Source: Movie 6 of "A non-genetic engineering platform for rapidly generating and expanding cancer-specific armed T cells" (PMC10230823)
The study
The authors culture human blood mononuclear cells with IL-2 and bispecific antibodies that bind CD3 on T cells and PSMA, a prostate cancer antigen, so that the T cells carry the antibody on their surface. They test how these armed T cells behave towards prostate cancer cells, compared with T cells grown with the conventional anti-CD3 antibody OKT3.

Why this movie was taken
It is the unarmed T cell condition in the PC-3 series; companion movies show armed T cells with PC-3, and both kinds with LNCaP (PSMA-positive). The caption says only "T cells"; from the text these are OKT3-cultured. Cancer cells were seeded 24 h before T cells were added at 2 T cells per cancer cell. Single greyscale panel, apparently transmitted light, with no fluorescent marker, label, clock or scale bar. Methods: one image every 5 min for 10 h; the file repeats frames, and its first and last frames look alike, so playback may not map simply onto time.

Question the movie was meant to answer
How do T cells without the bispecific antibody move and interact with PC-3 cells, and does the state of the PC-3 cells change?

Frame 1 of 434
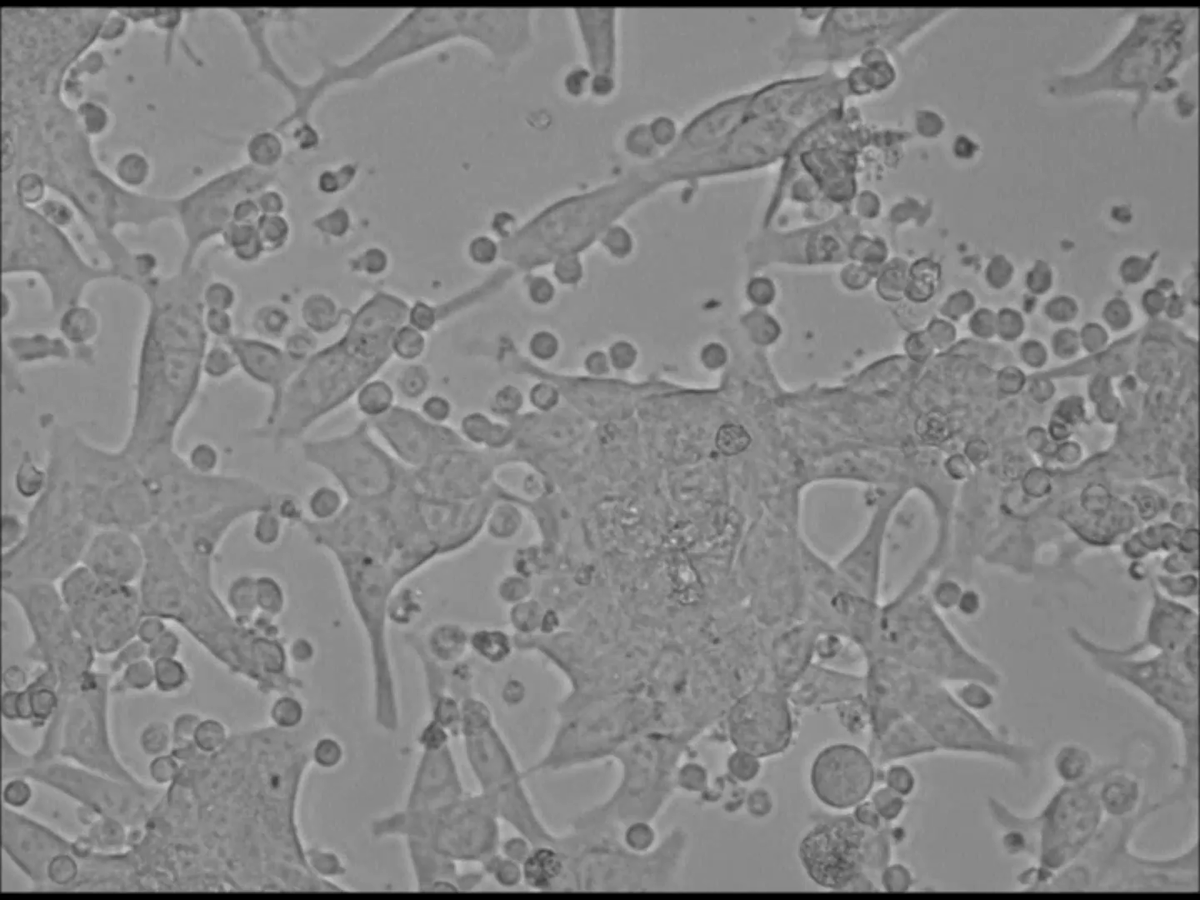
Two human cell populations share this dish: adherent cancer cells, spindle-shaped, star-shaped or merged into sheets, and the small round T cells among them. T cells normally crawl over other cells, sampling them through brief adhesions. If the T cell receptor, or an antibody bridging CD3 to a tumour antigen, engages strongly, they stop, form a synapse and release perforin and granzymes. The caption makes these unarmed T cells on PC-3, a line that a PSMA engager did not bind in other work (PMC9727128), so sustained killing would be unexpected. The cancer cells fit that label poorly, however. They resemble spindle-like LNCaP (PMC3102098) and the cells in companion files 2 and 4, captioned LNCaP, not the separate, oval, granular cells in files 7 and 9, captioned PC-3. File 1, captioned LNCaP, shows the oval type. Captions and files may be out of step, and these T cells could be armed, so I leave open what links them to their targets.

At this point most cancer cells look healthy: they are well spread, with long processes and a confluent island whose borders are hard to make out. Most T cells are rounded, lying singly or in small groups in the gaps, and many touch cancer cell edges, though one frame cannot separate passing contact from stable adhesion. Some damage is already present, as shrunken dark bodies and a large, granular rounded cell that is probably dying. A smooth rounded cell nearby could be in mitosis or detaching. Later death must be judged against this baseline.

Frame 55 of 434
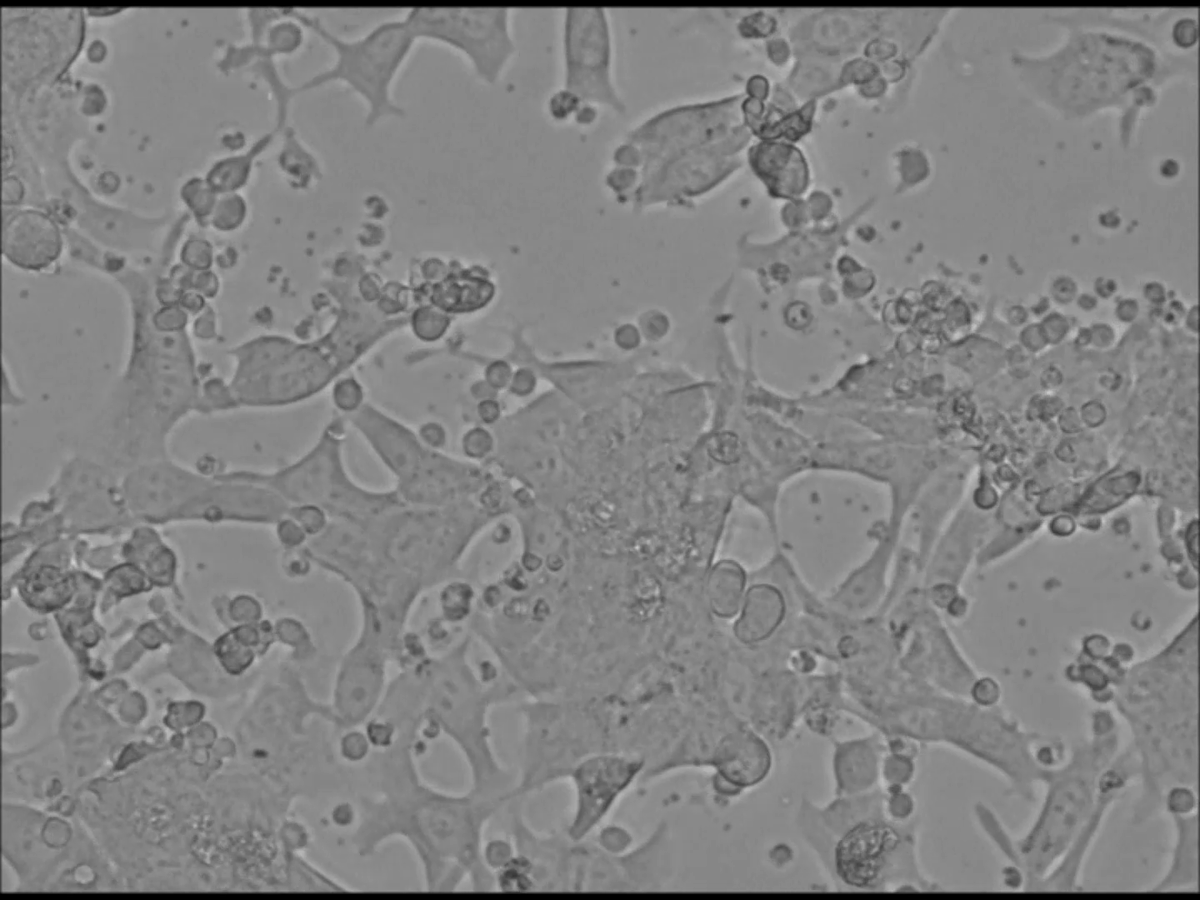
T cells gather on a few cancer cells, and several of those cells collapse, one with the blebbing typical of apoptosis. The spindle that bridged two neighbours is still smooth at about 20 min, with a handful of T cells along it. Five minutes later it has rounded and is studded with blebs smaller than the T cells. It loses its long process by about 50 min and ends as a compact clump with T cells attached. In a separate gap beside the island, an already rounded, granular cell is surrounded by T cells and becomes dark, shrunken bodies as its neighbour retracts. Contact followed by abrupt blebbing fits perforin and granzyme release switching on caspases. However, T cells could also be gathering on already stressed cells, and nothing here reports the pathway or what the T cells recognise.

The damage is patchy. Most of the large island stays spread, and two of its cells round up smoothly and each become two adjacent round cells, almost certainly divisions. The first pair flattens back within the interval, so cells beside the attacked ones are still cycling.

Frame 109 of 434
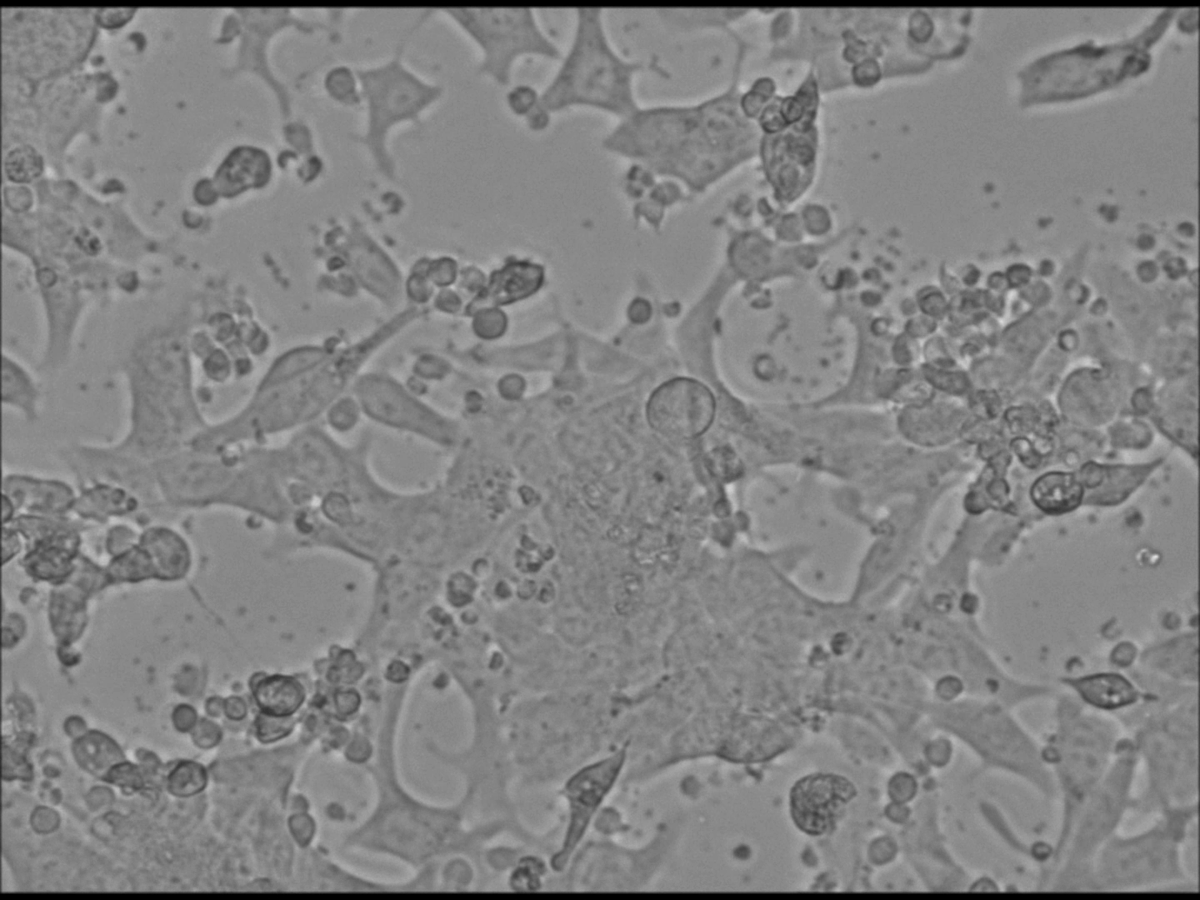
T cells keep attaching to single cancer cells at the island's margins, and more of those cells lose adhesion. In the gap beside the island, a thinly spread cancer cell already carrying T cells first draws in to a ragged star, then becomes a rounded clump with the T cells still attached. It drifts away, while a fine strand, probably a retraction fibre, stretches from the neighbouring clump. A slender cell farther up loses its anchoring process, rounds against a smaller round cell and ends granular. This second round of contact before contraction strengthens the case for T cell killing, probably through perforin and granzymes, though detachment alone does not prove death. The isolated granular cell, already rounded at the start, stays compact with few lasting T cell contacts, so some damage predates these encounters.

The island remains largely intact. Its two round daughters flatten back early in the interval, supporting division. A large smooth cell newly rounded at its upper edge carries a darker band across its middle by the end, as expected of chromosomes lined up at metaphase.

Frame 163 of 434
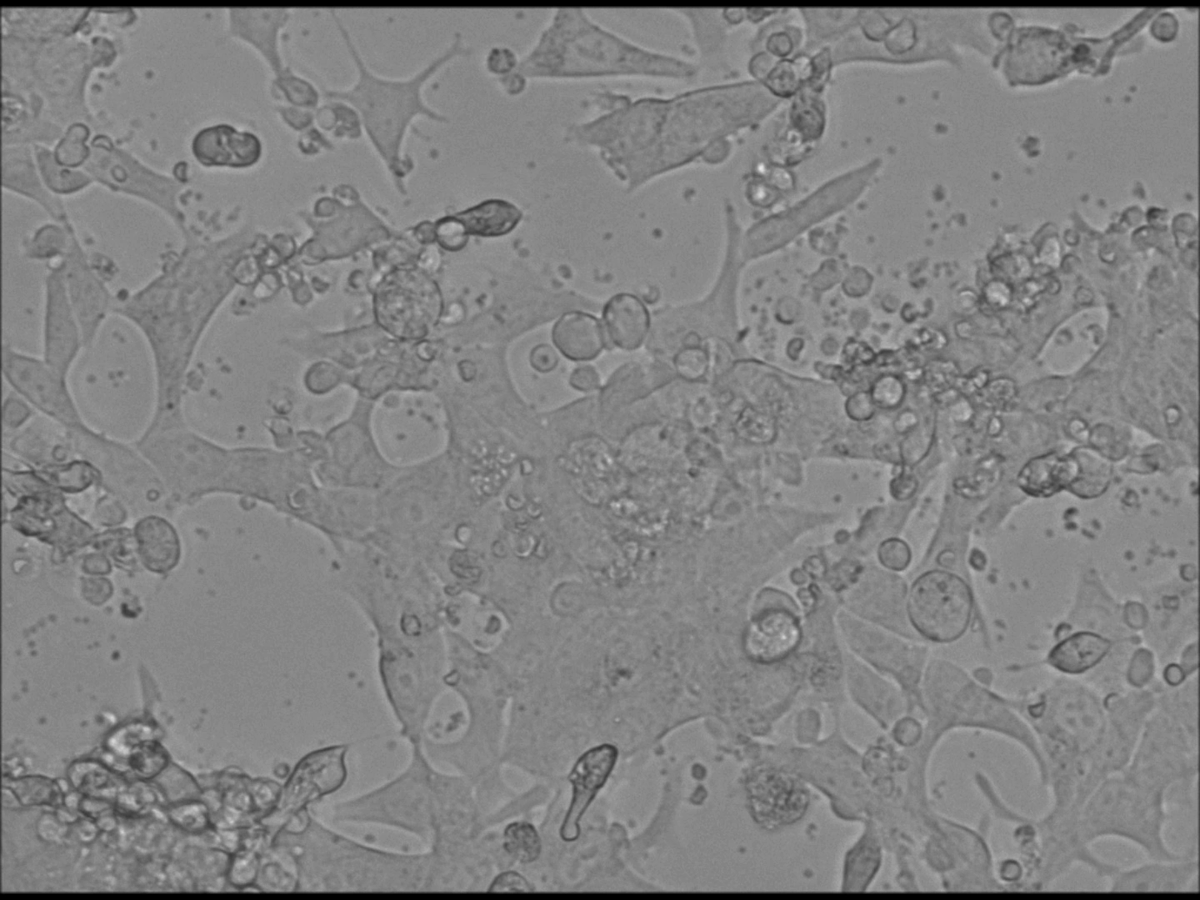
Damage stays concentrated where T cells accumulate. Beside the island, the clump of rounded cancer cells and T cells drifts onto the neighbouring sheet and merges into one dense aggregate, while the fine strand across the gap thins and is lost. On the far side of the upper gap, the dark, shrunken body held by T cells keeps its outline for most of the interval. Then one lobe turns pale and granular within a single 5 min step while the other stays dark. That suggests membrane failure in a cell already dying, although a focus shift brightens the round bodies nearby. The spindle cell whose process touched T cells shortens and rounds up, ending granular. This could be death or mitosis.

The island still proliferates and spreads. The metaphase-like cell at its upper edge splits about 20 min into the interval and its daughters spread. Other cells then round beside them, and one divides into two smooth round cells near the end. Another large cell rounds nearer the right margin, and cancer cells nearly close a gap at the lower edge. Injury therefore remains local, and without a death marker its cause stays inferred.

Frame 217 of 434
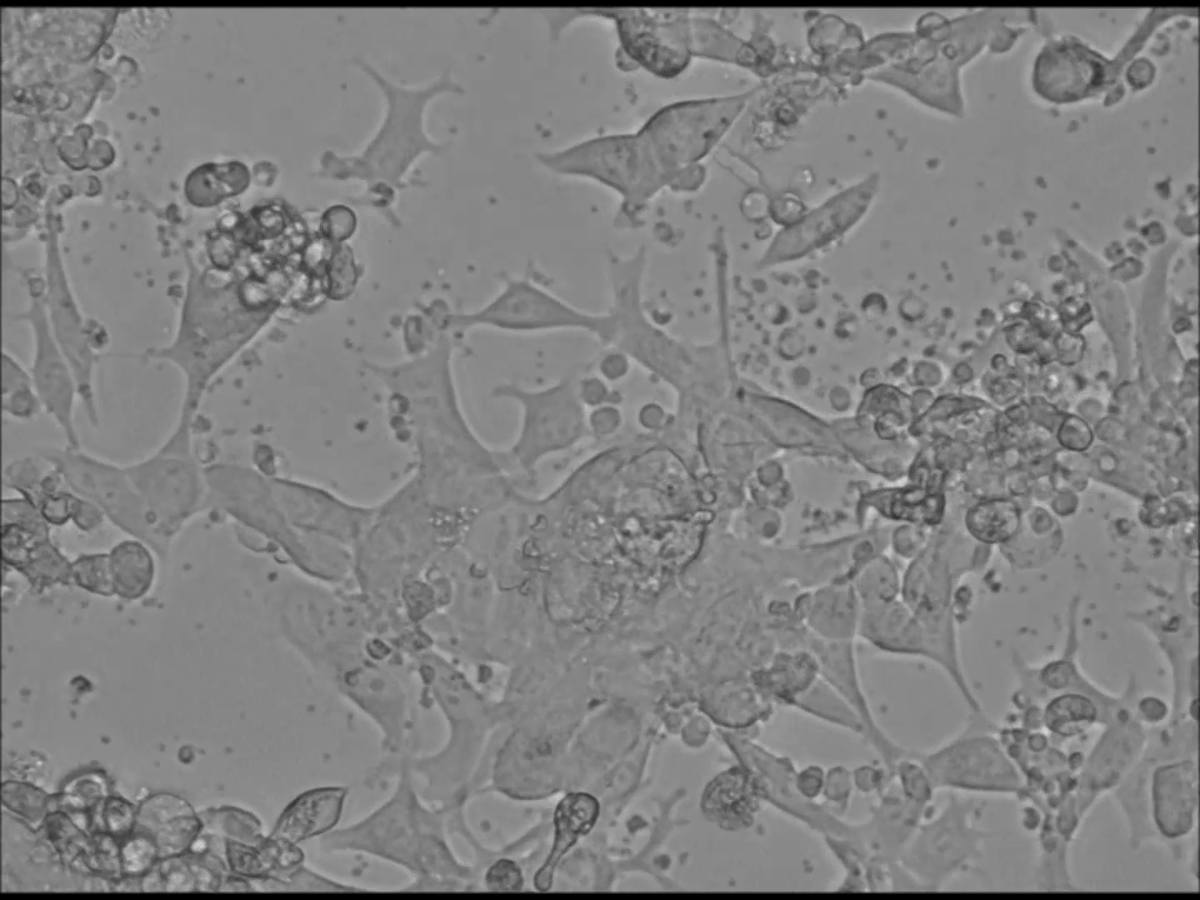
Loss of adhesion now reaches the main island of cancer cells, so "local" injury is no longer quite right. At its upper left margin, the cells carrying T cells, including the large granular one, round up and release their neighbours. They are then drawn with their T cells into one compact cluster, hanging on a cancer cell that is still spread. The holes there open into a wide gap, and beside the island the sheet around the dense aggregate separates into spindles. Loss of attacked cells probably breaks junctions and lets survivors contract, though ordinary cancer cell motility could widen gaps too. T cells may be adhering to one another as well as to dying targets.

Proliferation continues close by. The large round cell near the island's right margin was in mitosis: it forms a furrow, splits in two, and both daughters respread. The pair at the upper edge also flattens, and a round cell farther out elongates, perhaps entering anaphase. Killing, if that is what removes the marginal cells, and division therefore run side by side.

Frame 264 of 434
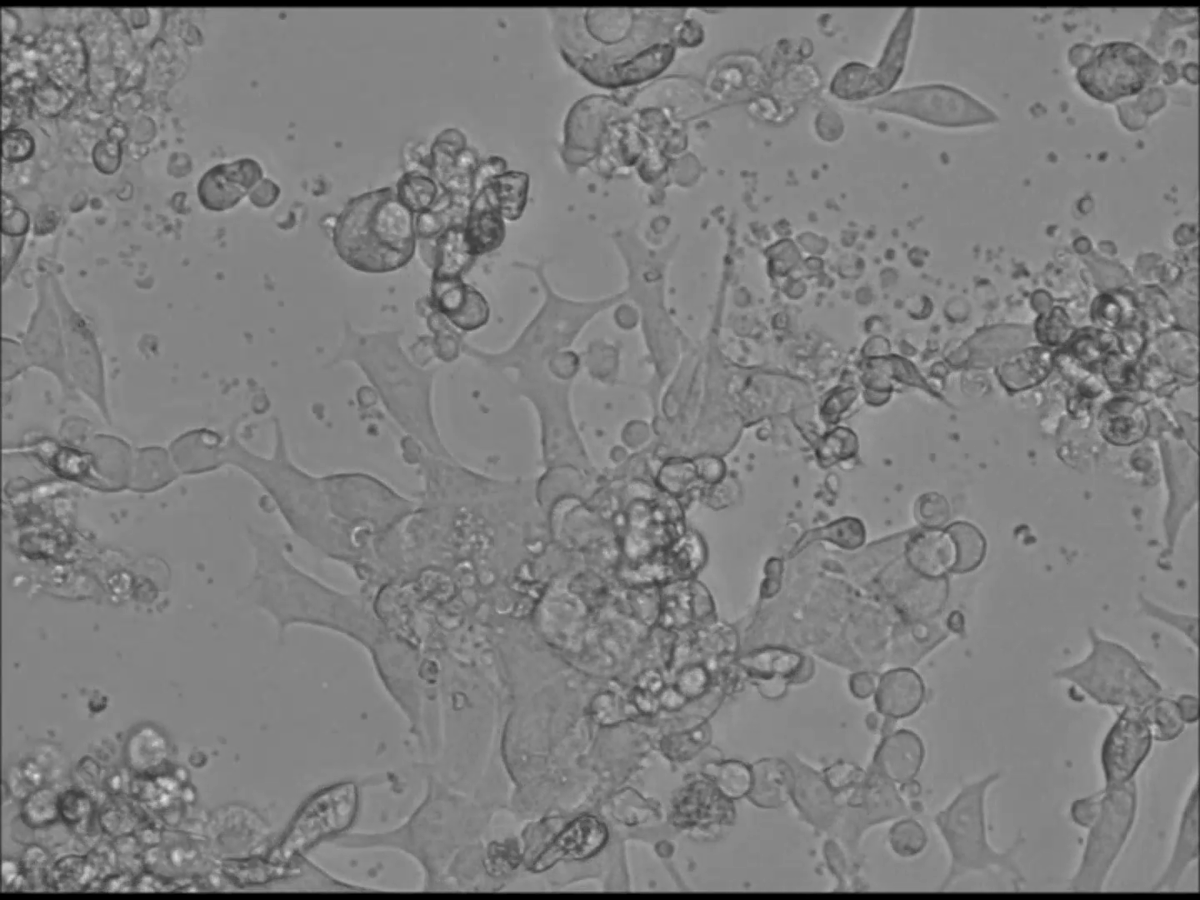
Injury now reaches cancer cells both inside and beyond the island. The cell supporting the upper left cluster releases its rear process, then rounds up beneath the attached T cells, while the star-shaped neighbour the cluster drifts into is lost as a separate cell. The isolated spindle above the island holds its shape for a time, then abruptly collapses into a small clump, and a smooth rounded cell farther up breaks into a bleb-like cluster, so rounding there ended in probable apoptosis rather than clean division. In the island's core, a granular patch becomes a mound of rounded bodies, probably dying cells with T cells, although refocusing sharpens them. The broad bridge to the dense aggregate gives way, leaving a thin chain of rounded and spindle cells, as expected when dying cells stop carrying tension.

Division continues amid this loss. One large cell hangs from the aggregate at the new gap until it lets go and rounds up; it and a second rounded cell below each become a pair, and another on the far side of the island also divides. Mitotic rounding loosens adhesion too, so it probably helped open the gap, and not every retraction reflects T cell attack.

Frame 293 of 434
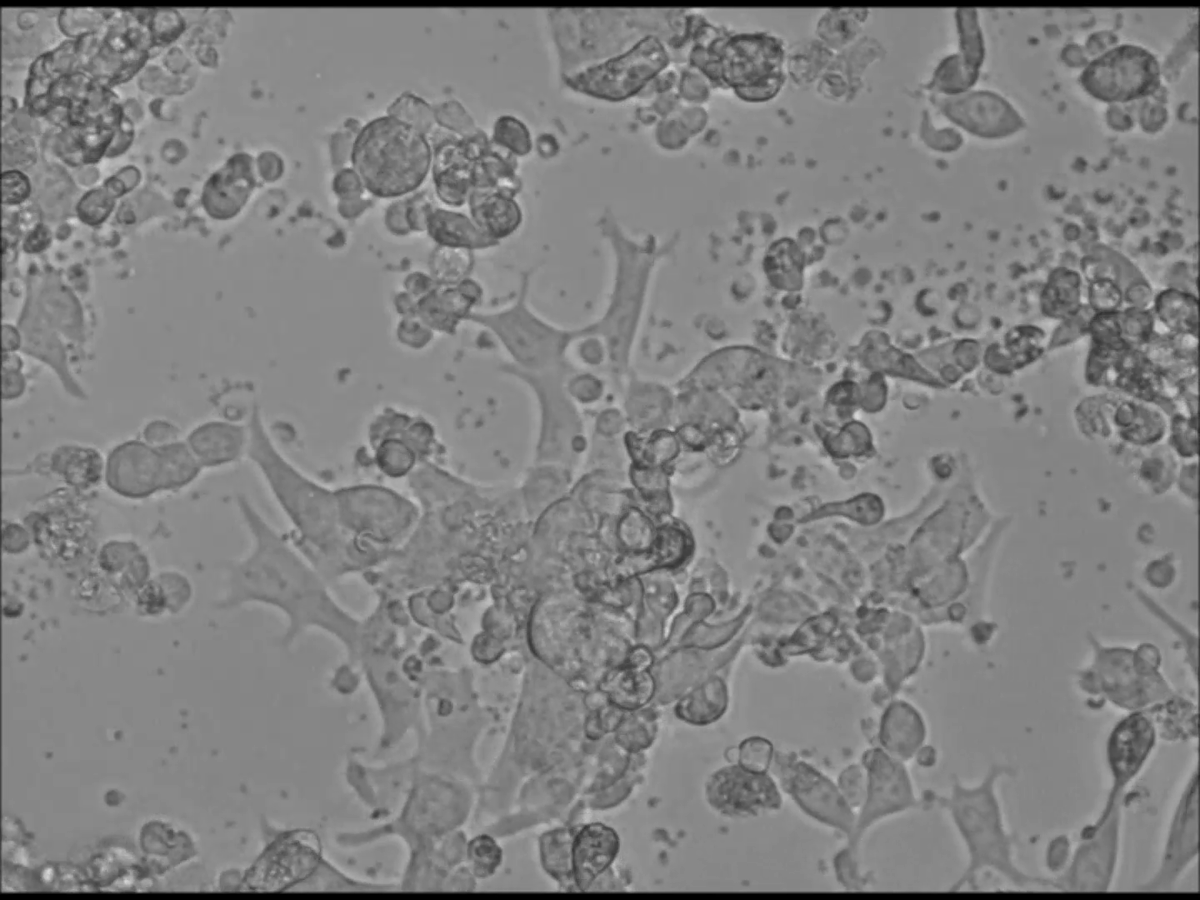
Collapse at the island's upper left margin is again switch-like. A spread cancer cell with T cells at its tip keeps its shape for about 10 min, is blunt at 15 min and by 20 min is a compact cluster of blebs that never respreads. Slow accumulation of damage followed by rapid loss of adhesion fits caspase activation after repeated T cell hits. In other solid tumour cells, several sublethal hits add up to death (PMC8410835), but the hits here are inferred. Contact alone is not enough: T cells from the old cluster now sit on the star-shaped neighbour's process, yet it stays spread. It may be early in the attack, resistant, or merely holding them. Farther along the margin, a cell loses its thin upward process and bulges into a dome beside T cells.

In the separate sheet on the right, the paired daughters flatten and extend spikes, confirming division, while the sheet's opposite edge breaks into a T cell-associated clump. Round cells below also partly respread. Killing probably continues, then, but surviving cancer cells still divide and re-adhere beside it.

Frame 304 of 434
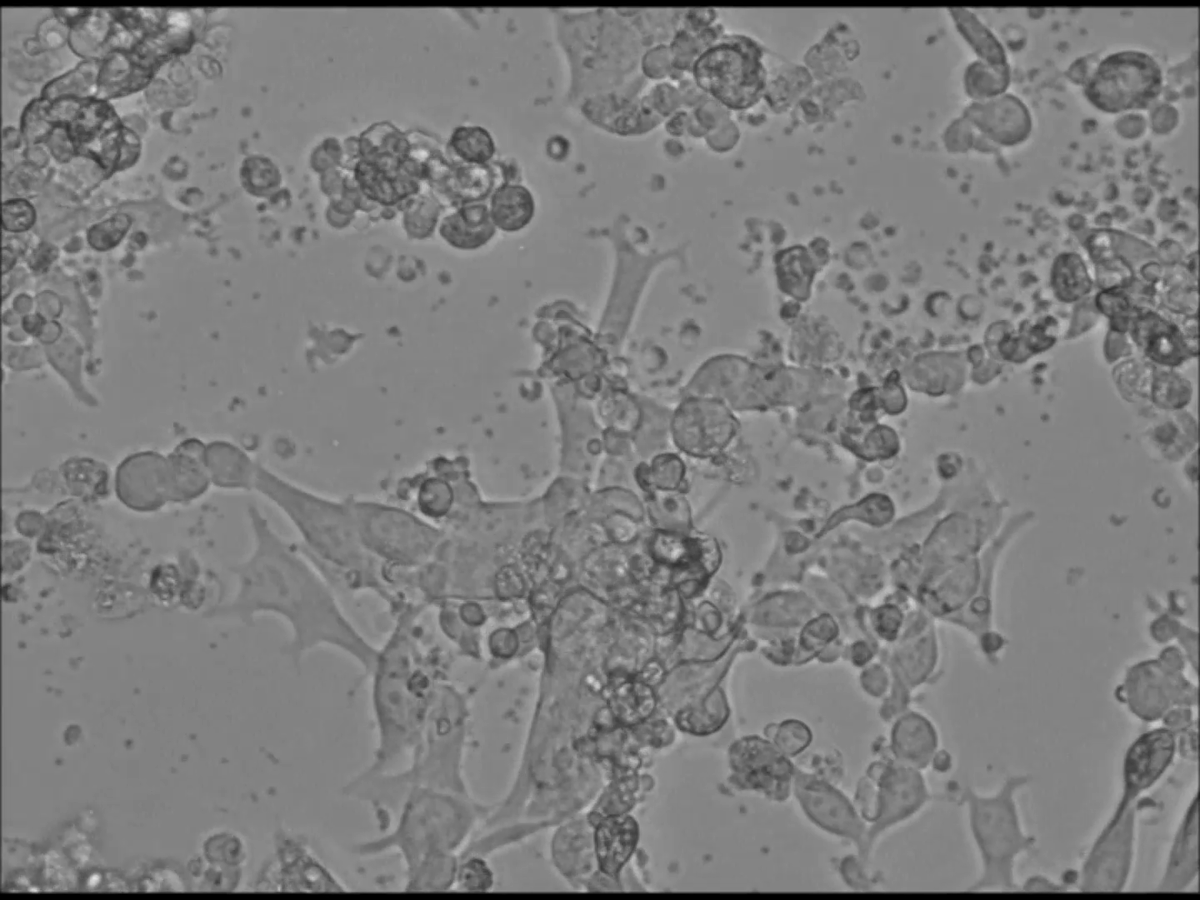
The star-shaped cancer cell that last held T cells at the end of a long process is now giving way, which favours early attack over simple resistance. Its process stays extended at first, then within one 5 min step it retracts and reels the T cells and their dark, rounded cargo in over its shortened body. The trunk below it and a separate forked neighbour stay spread. That fits loss of adhesion under actomyosin tension, but these frames do not establish death. In the old cluster left behind, the large smooth round cell abruptly becomes a small granular core among bleb-like bodies, probably apoptosis, whether T cell-driven or secondary to prolonged detachment.

The T cell-associated clump at the edge of the right-hand sheet needs correcting: its T cells loosen and smooth, spread cancer cells remain there, so that contact was not clearly lethal. The paired daughters beside it stay flat. A large cell is rounding at the island's upper margin, either entering mitosis or detaching. Outcomes after T cell contact thus remain mixed.

